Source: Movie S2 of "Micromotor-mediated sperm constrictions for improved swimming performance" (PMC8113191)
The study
The authors capture single bovine sperm cells in 3D-printed conical microcaps, part-coated with a thin iron layer, and examine how the cap and a magnetic field affect swimming and the flagellar beat.

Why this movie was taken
It follows one micromotor with a free rotation cap (FRC), whose wide round cavity lets the sperm head roll inside. A 5 mT magnetic field is periodically switched on and off. Caps are 20 µm long and 9 µm at the wide end. Sperm and caps are mixed in SP-TALP medium in a channel 150 µm high, on a stage at 38 °C. Greyscale light microscopy, one panel, no fluorescent marker. The exact imaging mode, frame interval, playback speed and switching times are not given for this file, and the two frames seen show no clock, scale bar or field label.

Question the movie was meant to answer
Does the micromotor's motion differ between periods with and without the magnetic field, and if so, how?

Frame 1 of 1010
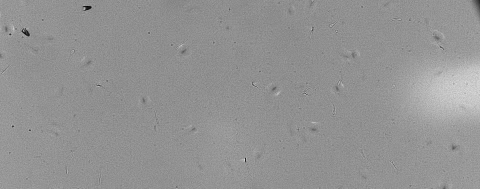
Bovine sperm share a fluid channel with iron-coated microcaps, and a cap becomes a micromotor when a sperm swims in and lodges its head there. The engine is the flagellum: ATP-driven dynein motors slide the axoneme's microtubule doublets, and the resulting bends travel tailward and push the cell forward against viscous drag. Free bovine sperm normally roll about their long axis as they swim, which helps average out an asymmetric beat into a fairly straight path. The wide cavity of this cap should let the head keep rolling inside, even when the field holds the cap's orientation. A uniform field would turn the iron-coated cap without pulling it along, so propulsion should still come from the sperm. The experiment asks how switching the field changes the motor's path and speed, and perhaps the beat itself.

At this moment two dense, opaque bodies lying close together look like caps, far darker than the thin, transparent sperm. Many uncapped sperm surround them, some with sharp heads or tails and others blurred because they swim or rest at other depths. I cannot resolve which cap holds a sperm, and one still frame shows neither beating, rolling, speed nor whether the field is on.

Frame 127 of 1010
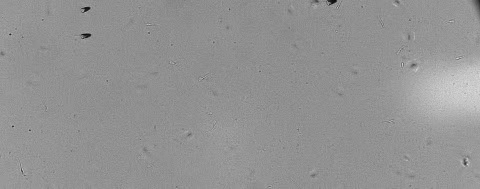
A sperm is driving the lower of the two caps, closed tapered end first, with a thin flagellum trailing from the wide rear opening. Nearby debris stays put, so flow is an unlikely cause. It carries its load about five cap lengths in all.

At first the motor advances slowly on an oblique heading, its pale open rim showing, so the cap is tilted in depth. By frame 27 it has snapped round by about 30°, and in the same step the idle neighbour lies flat, its outline lengthening by about a quarter. One cap has a working sperm and the other does not move itself, so their shared jump points to magnetic torque: the field has probably just come on. Pace then rises to about 1.5 times its starting value.

The field does not hold the motor on one line. It turns on to match the idle cap, swings about 30° past, and comes partly back. The dark side of the cap changes over with each swing, as if the cap rolls slowly about its own axis. If the iron's magnetic axis is not quite the cap's axis, such rolling would make the cap cone around the field direction.

In the last few frames the idle cap tips up again and shows its open end, so the field has probably just gone off. Head rolling inside the cap cannot be resolved. A third cap enters from the upper edge.

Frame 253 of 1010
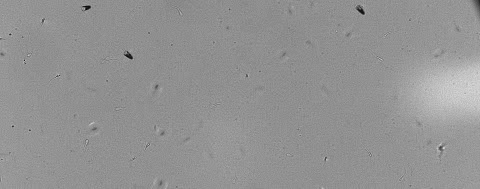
The field is probably off: the idle cap stays tipped in depth with its pale open end exposed, and the motor's open rim comes into view too. The captured sperm keeps pushing, closed tip first, but its pace drops to roughly three-quarters of its recent field-on value and then stays even over about four cap lengths. The sperm itself need not have weakened; a tilted cap nosing along a channel wall would waste thrust.

The motor turns by about 40°, fastest at the start, and the turn fades until the heading is nearly steady. Free bovine sperm that do not roll swim in circles because their beat is asymmetric [PMC8387022], but a constant asymmetry should keep the path curving. A turn that dies away toward one direction, close to the one the motor had when the movie began, fits a weak steady aligning influence better. A residual or ambient magnetic field, or the wall, are guesses.

The third cap moves more slowly into view and turns in the same sense by some 60°.

The flagellum is seen behind the cap early, then becomes hard to separate from passing sperm, so any change in beat or head rolling stays unresolved.

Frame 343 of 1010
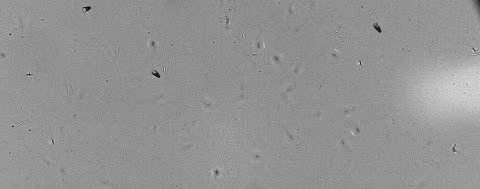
The sperm now drives its cap along a nearly straight line: the turn has stopped, and it covers about three cap lengths, closed tip first, at the same steady, slower pace. The idle cap still lies tipped with its open end exposed, so the field is probably still off. A blurred sperm, probably at another depth, passes close by without deflecting it.

The motor's open rim stays visible, so the cap swims tilted, yet it remains about equally sharp for several cap lengths. It cannot be climbing or diving steeply all that time; it more likely slides along a surface. The heading it has settled on is the one it held at the very start, before the first probable switch. That repeat argues against aimless wandering and favours some weak, constant alignment, from a residual or ambient magnetic field or from the wall.

The third cap also advances steadily, at about three-quarters of the motor's pace and on a roughly similar heading, so it is probably sperm-driven too.

The motor wobbles only slightly about its course, probably from beat recoil. Only traces of flagellum show behind it, so the beat remains unresolved.

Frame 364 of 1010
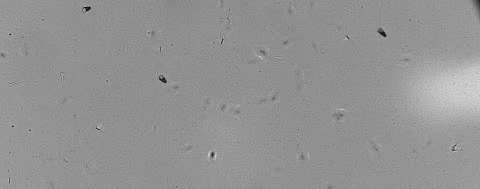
The sperm keeps its cap on a straight, steady course, covering a little under one cap length closed end first, so its flagellum still supplies thrust with no sign of a new switching event. The cap's axis swings slightly to either side of its course and back, without adding up to a turn. This is probably the yaw and roll recoil of each beat, passed from the confined head to the cap.

The third cap runs at about four-fifths of that pace on a nearly parallel heading. The idle cap stays tipped with its open end exposed, as it has since the field probably went off, so it is not reporting a new alignment. Two caps sharing a heading without a strong field again hints at a weak common bias.

Beside the motor, an uncapped sperm swims away roughly twice as fast, flickering between a broad pale and a thin dark profile. That fits a flat bovine head rolling, and suggests the drag cost of the cap. The captured head stays hidden.

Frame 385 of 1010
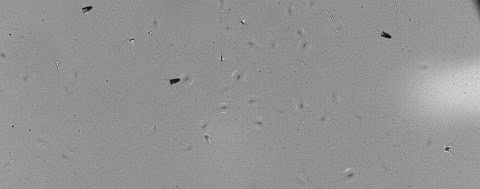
The field has probably just come on, while the captured sperm's flagellum keeps pushing. By frame 367 the motor has snapped round by about 30°, its open rim disappears and it lies flat. In the same step the third cap turns the same way by about 15 to 20°, and the idle cap drops from its tipped position to lie at full length. Three separate caps responding together, one of them without thrust of its own, is hard to explain by an asymmetric beat or a collision; magnetic torque on the iron fits well.

The motor then turns more slowly by a further 20° or so, ending near the idle cap's direction. The two swimmers do not become parallel, perhaps because each cap's magnetic axis differs from its geometric axis.

The motor covers about one cap length, faster than in the straight run. Part of that step may be the cap's midpoint swinging as it flattens, but its pace stays raised once the jump is over.

A nearly straight stretch of flagellum shows behind the motor at the end, but the beat and head rolling remain unresolved.

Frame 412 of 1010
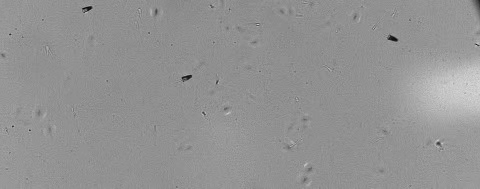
The captured sperm now pushes along a heading that the cap holds. The motor turns about another 5 to 10° early on, in the same sense as before, then settles nearly parallel to the idle cap and advances about one cap length along its own axis. A large fast turn that fades into a stable direction is what a magnetic torque should produce at low Reynolds number, because the torque shrinks as the iron aligns. The idle cap also stays flat and still, so the field is probably still on.

The pace eases a little from the interval before but remains about a fifth above that of the straight field-off run. A flat cap, clear of the wall, could account for such a gain without a stronger beat.

Faint, splayed traces behind the open end show the flagellum is still beating, but its waveform is not resolved.

The third cap covers a little over half that distance and keeps its own heading, still about 40° from the motor's. Both can be magnetically held and yet diverge if the iron on each cap has a different magnetic axis. Head rolling remains hidden inside the opaque cap.

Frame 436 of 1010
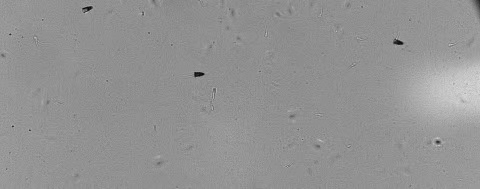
The captured sperm keeps pushing, but its cap begins to swing off the heading it seemed to hold. Over about 1.1 cap lengths, the motor's axis first stays near the idle cap's direction and then turns away by about 15°, with its path levelling out in the same sense. The idle cap stays flat and still at full length, so the field is probably still on.

The dark side of the motor's rear changes as it swings, just as it did during the first probable field-on stretch. The cap is probably rolling slowly about its own axis. If the part-coated iron is magnetised at an angle to that axis, a rolling cap must cone around the field, so its heading swings while its magnetic axis stays aligned.

The third cap covers about half the motor's distance and turns only slightly. Late on, an uncapped sperm lies against its flank; the traces standing off that side belong to this neighbour and do not show the captured flagellum.

Thin, nearly parallel traces trail from the motor's open end. They probably mark successive flagellar positions in a narrow beat envelope, but cannot give frequency or reveal head rolling.

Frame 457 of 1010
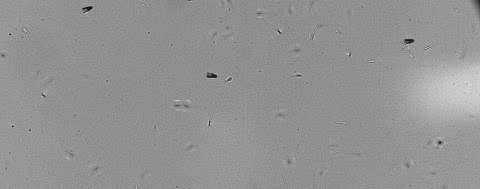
The captured sperm keeps thrusting, taking its motor about 1.2 cap lengths at a slightly faster pace. Its axis swings a further 10° or so away from the idle cap's direction, and the path bends gently after it. The idle cap still lies flat and unmoving, so the field has probably not gone off.

The third cap covers nearly as much distance but turns the opposite way by about 20°. Opposite turns do not rule out a common field. Two caps that roll at their own rates, each magnetised off its geometric axis, would cone around the same direction out of step. An uncapped sperm crosses beneath or over the third cap and comes out on its other side, so contact may also have helped to turn it or speed it up.

Another uncapped sperm, its profile flickering as if rolling, moves just ahead of the motor without touching it.

A pale stripe opens along one side of the motor's rear as the swing reaches its limit. The cap has probably rolled so that its coated side now faces the other way, but head rolling stays hidden.

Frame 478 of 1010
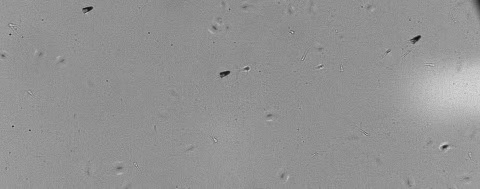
The swing reverses while the captured sperm keeps pushing: the motor turns back by nearly 30° and ends close to the idle cap's direction. The idle cap has stayed flat throughout, so this is not a new switch; the field has probably been on since the last shared jump. The pale stripe leaves one side of the motor's rear and reappears on the other as the heading changes. Heading and shading turning over together is what a slowly rolling cap would show if its iron were magnetised at an angle to its axis. A uniform field resists tilting of that magnetic axis but cannot stop the cap spinning around it.

The third cap turns the same way by about 30°, most sharply early on, and ends roughly 20° past the idle cap. It probably cones around the same field more widely, and two uncapped sperm close to it may contribute.

The motor covers about 1.3 cap lengths at much the same pace as in the last interval. The third cap moves about half as far. Head rolling and beat remain unresolved.

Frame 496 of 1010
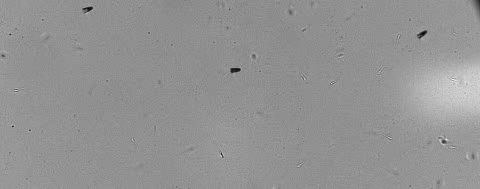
The captured sperm keeps pushing, nearly one cap length, while the motor passes the limit of its swing and starts back. Its axis holds near the idle cap's direction at first and then tips by about 10 to 15°, ending slightly off it. The idle cap stays flat and still, so the field is probably on and this is the same slow coning as before. The pale patches at the motor's rear disappear as it swings, as expected if the cap is rolling its coated side into view.

The pace is a little lower near this limit than at the opposite limit of the swing. Either the cap is slightly better placed for thrust in one roll position, or the path dips in depth; the frames cannot tell which.

The third cap covers about three-quarters of that distance along its own axis with hardly any turn, so its swing is now out of step with the motor's.

The uncapped sperm ahead curves away from the motor, its head alternating between broad and narrow profiles as expected from rolling, so it is unlikely to be drawing the cap along. Flagellar traces shift from straight behind to one side, but the waveform and captured head's rolling remain unresolved.

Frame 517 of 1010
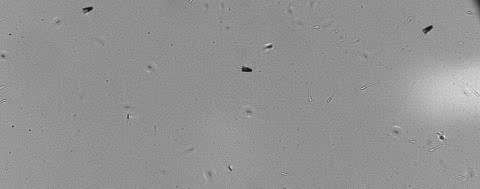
The captured sperm carries its cap through the other half of the swing: the motor's axis turns by about another 20° in the same sense and ends some 25° past the idle cap. The idle cap remains flat and motionless, so magnetic torque has probably not been lost. The heading stops near the limit it reached in the previous swing, and a pale stripe opens again on the same side of the rear. A bounded, repeating swing tied to the cap's roll fits coning around a held magnetic axis better than free steering by an asymmetric beat.

Progress is about one cap length, slightly faster than before. The path stays flatter than the final axis, as if the cap turns before the course follows.

The third cap covers about two-thirds of that distance and barely turns, so the two now diverge by about 45°, consistent with caps coning out of step. A thin trace at its rear supports it being sperm-driven.

The uncapped sperm ahead moves off, its head still rolling, so it is unlikely to drive a turn that continues as they separate. Beat frequency and captured-head rolling stay unresolved.

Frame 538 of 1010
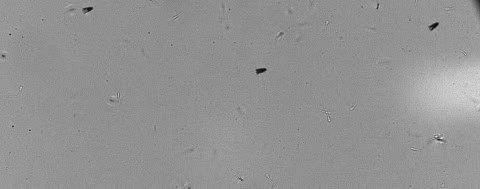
The captured sperm pushes its cap through the return swing: after lingering at the limit, the motor turns back by about 25°, fastest late on, and ends close to the idle cap's direction. This repeats the earlier return almost exactly, and the idle cap has stayed flat, so the field is probably still on and no switch is needed. The pale stripe again moves from one side of the rear to the other with the heading. The motor has now swung both ways twice between the same limits, which points to slow, continued rolling of a cap whose magnetic axis lies off its geometric axis.

The motor covers about 1.4 cap lengths, its fastest stretch since the field probably came on, while its course flattens first and then follows the axis. The third cap covers about half that distance and hardly turns.

The tip passes over a stationary speck without slowing. The swing back starts at about that time, but the same reversal happened before with no speck in the way.

Straight, paired flagellar traces appear behind the cap mid-turn; captured-head rolling stays hidden.

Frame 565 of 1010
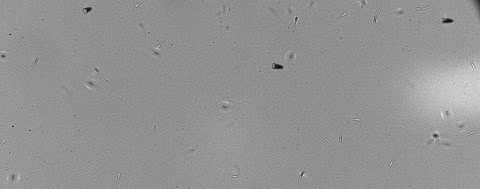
The field has probably just gone off, while both captured sperm keep pushing. The motor first completes its swing toward the idle cap's direction and has begun the expected swing back. Then, at about frame 557, the idle cap tips up within a few frames and shows its pale open end. The motor's own open rim appears at once and it turns on past the idle cap, by nearly 30° in all. The third cap, which had been turning slowly, now turns the same way faster, ending about 25° from where it began. A local nudge or beat asymmetry would not readily explain a simultaneous change in three distant caps.

Only the last part of the motor's turn can be credited to the loss of torque, since the swing was already under way.

The motor covers about 1.4 cap lengths. Its pace is high at first and is already falling by the end, as it did when the field probably went off before. A tilted cap pressed toward a wall could waste thrust in this way.

Flagellar traces behind both moving caps confirm that sperm drive them; head rolling is still hidden.

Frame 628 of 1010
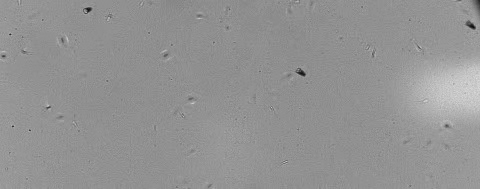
The captured sperm still drives its cap, but less effectively: over this longer interval it covers only about two cap lengths, at little more than half its recent field-on pace. This is the same pace it held in the earlier field-off stretch. The idle cap remains tipped with its open end exposed, so the field is probably off.

The motor turns by about 25°, fastest early and fading, and its course lags behind its axis. The third cap turns the same way by about 45° and also slows to roughly half. Both swimmers therefore lose pace and turn in the same sense together, which argues against a fault in one sperm or two unrelated beats.

The motor's pale rim stays exposed as a broad oval, so the cap is clearly tilted in depth. Progress at an angle to the focal plane would shorten the visible path, and nosing against a channel wall would waste thrust; either could contribute to the slowdown. A weaker beat is possible, but the flagellum shows as a curved trace behind the cap part-way through and is plainly still working. Blurred uncapped sperm pass without an obvious deflection, and head rolling stays hidden.

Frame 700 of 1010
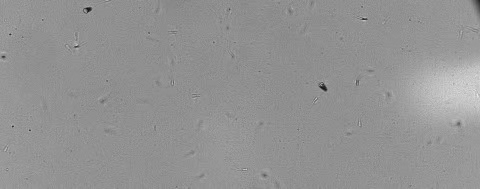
The captured sperm keeps pushing at the same reduced, even pace, a little over two cap lengths in this interval, so the slowdown has persisted. The cap's axis turns only about 5 to 10° further and then stops. The heading it settles on is the one it held in the earlier field-off stretch, so the motor again seems drawn to one preferred direction by something weak and steady, such as a residual or ambient field or the wall. No abrupt rotation marks a switch, and the idle cap stays tipped with its open end exposed.

The motor now travels nearly along its axis, with its rim still showing as a broad oval, so the cap remains tilted.

The flagellum is unusually clear here: it trails straight behind at some moments and curves off to one side at others. It is beating throughout, so a stopped or failing tail is not the reason for the slow pace, though frequency cannot be read.

Early on, an uncapped sperm overlaps the cap's rear; it soon separates, and the path continues, so any contact had little lasting effect. The third cap swims out of view. Head rolling remains hidden.

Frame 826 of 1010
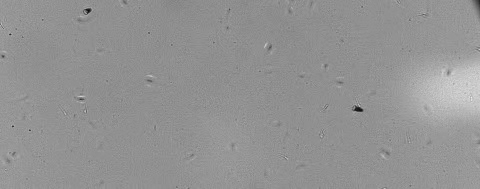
The captured sperm keeps pushing, covering nearly four cap lengths, but crowding by uncapped sperm interrupts its steady course. It first holds the heading and slow pace of the last interval. Part-way through, an uncapped sperm crosses its tip, and the motor then slows to little more than half that pace for some 30 frames before recovering. Contact or flow from that sperm is a plausible cause.

The cap then looks foreshortened, as if tipped more steeply, and turns by about 35° in two late steps, the second of them within a few frames. A blurred sperm shows beside the tip during that step, so a push is possible, although the cap could also be righting itself from its steep tilt.

The idle cap stays tipped with its open end exposed throughout, so the turn happens with the field probably still off.

At the very end, another uncapped sperm swims into the cap's flank. The traces standing off sideways there are its tail, so they say nothing about how the captured flagellum is pointed. Head rolling stays hidden.

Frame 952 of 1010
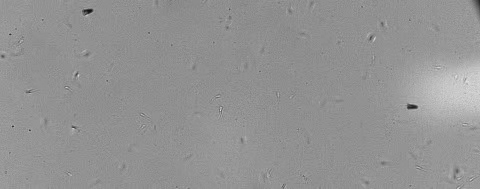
The field has probably come back on: at about frame 833 the idle cap drops abruptly from its tipped position to lie flat, and the motor's open rim vanishes in the same step. Just before this, the uncapped sperm that had run into the motor's flank passes across it and emerges near the tip, dipping the tip by some 20° for a few frames, so contact and switching overlap in time.

The motor then turns by about 30° over the next 50 frames to lie nearly parallel to the idle cap, stays there for a while, and swings back by about 30°. The idle cap remains flat, so the swing back is not a loss of field. It has the size of the earlier field-on swings, and the dark side of the cap again changes over, as expected from slow rolling around an offset magnetic axis.

Progress is unusually slow at first, then climbs about threefold, giving nearly five cap lengths overall. At the first clear switch-on, pace rose promptly, so this delay is probably not magnetic. The captured cell may have been disturbed by the collision, but that is a guess. Straight paired traces behind the cap show its flagellum working. Head rolling stays hidden.

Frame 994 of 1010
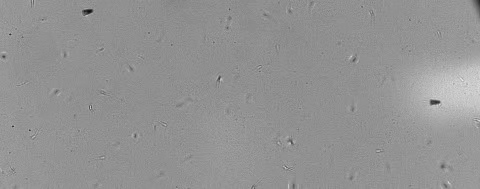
The captured sperm keeps pushing strongly, covering about two cap lengths. The acceleration has levelled off near the pace of earlier field-on stretches, so the motor was not permanently impaired. Steering still oscillates: the cap swings by about 25°, to the idle cap's direction and slightly past it, then returns by a similar amount, while the course bends only gently.

The idle cap stays flat and still, so the field is probably on throughout. The swing keeps within the same limits as before, and pale patches appear inside the cap's rear mid-swing and then fade, so the cap is probably still rolling slowly and coning around its magnetic axis. The captured sperm's beat probably supplies the torque for that roll, since a steady uniform field cannot spin the cap.

An uncapped sperm reaches the tip late, after the return has begun, so it may add a push but did not start it.

Near-parallel flagellar traces trail straight behind, consistent with thrust roughly along the cap's axis; head rolling stays hidden.

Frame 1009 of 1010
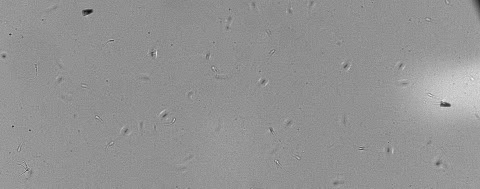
The captured sperm keeps pushing, carrying its cap nearly one cap length forward at a pace similar to or slightly above the last interval's, but a passing sperm probably knocks it sideways. The uncapped sperm near the tip seems to cross the cap and emerge beside its rear, then swims away with its flagellum trailing toward the motor. As it leaves, the cap shifts sideways by about a quarter of its length, away from that sperm. Contact, or flow from the departing sperm's flagellum, explains this better than a field switch, since the idle cap stays flat and still. The axis also tips by about 10°, but that continues the swing already under way and reaches only its usual limit.

Straight traces behind the open end show the captured flagellum still working. Pale patches inside the cap brighten, then fade, as in earlier slow rolls.

Across the movie, the caps' own behaviour marks three probable field-on and three field-off stretches. With the field, the motor lies flat, swims faster and swings between two limits. Without it, the motor tilts, slows and settles on one other heading. Head rolling inside the cap was never resolved.

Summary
A captured bovine sperm powers this micromotor: dynein-driven flagellar bending pushes the cap closed tip first, while a uniform field on the iron can only turn it. Times are frame numbers, because the frame interval is unknown. The idle cap, which does not propel itself, acts as a field gauge: it lies flat at 27–121, 367–557 and 833–1009, and is tipped with its open end showing at 1–25, 123–365 and 559–831. Each time it drops flat, the motor flattens in the same step, and at 25–27 and 365–367 it also snaps round by about 30°. In the flat periods, probably field on, the motor swims faster and its heading swings repeatedly through about 30°, its dark side changing over with each swing. In the tipped periods, probably field off, it tilts, slows, turns gradually and settles on one other heading. A third sperm-driven cap turned at the same switches. Uncapped sperm collided with the motor near 753–845 and 991–1005. Thrust was never seen to stop.

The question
Yes, within the limits of one motor and of switch times inferred from the caps. With the field, the motor moves at about 0.5 to 0.57 pixels per frame, against 0.35 to 0.37 without it, so roughly 1.4 to 1.5 times faster; the third cap shows a smaller difference in the same sense. How quickly uncapped sperm images change shows no matching rise and fall, so a varying playback rate is unlikely. The last field-on stretch began slowly, just after a collision, and then reached full pace. Steering differs as well: bounded swings with the field, a slow turn onto a fixed heading without it. In Movie S1, where the field is labelled, the free-rotation motor with field was also faster and swung more widely than the one without. The pace difference need not mean a stronger beat, since the field also lays the cap flat. Beat waveform and head rolling were not resolved.

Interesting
First, heading and shading swing together in every probable field-on stretch, and in Movie S1 the cap's clear window changes sides as it swings. The cap probably rolls slowly with its magnetic axis off its geometric axis, so it cones around the field. The lockstep is clear; the offset is inferred. Measuring each cap's magnetisation, then comparing its angle with the swing, would test this.

Second, the motor tilts and slows whenever the field is probably off. It may nose along a channel wall, wasting thrust, and the field may help simply by keeping it level. I am fairly confident of the slowdown, unsure of its cause. Depth tracking in a taller channel, with high-speed imaging of the beat, would separate posture from flagellar output.

Third, without the field the motor settled on the same heading in two long stretches and held it in the opening frames. A constant beat asymmetry should have kept it circling. A residual or ambient magnetic field, or the wall, could align it weakly; this is a guess. Cancelling the ambient field, or using uncoated caps, would tell.

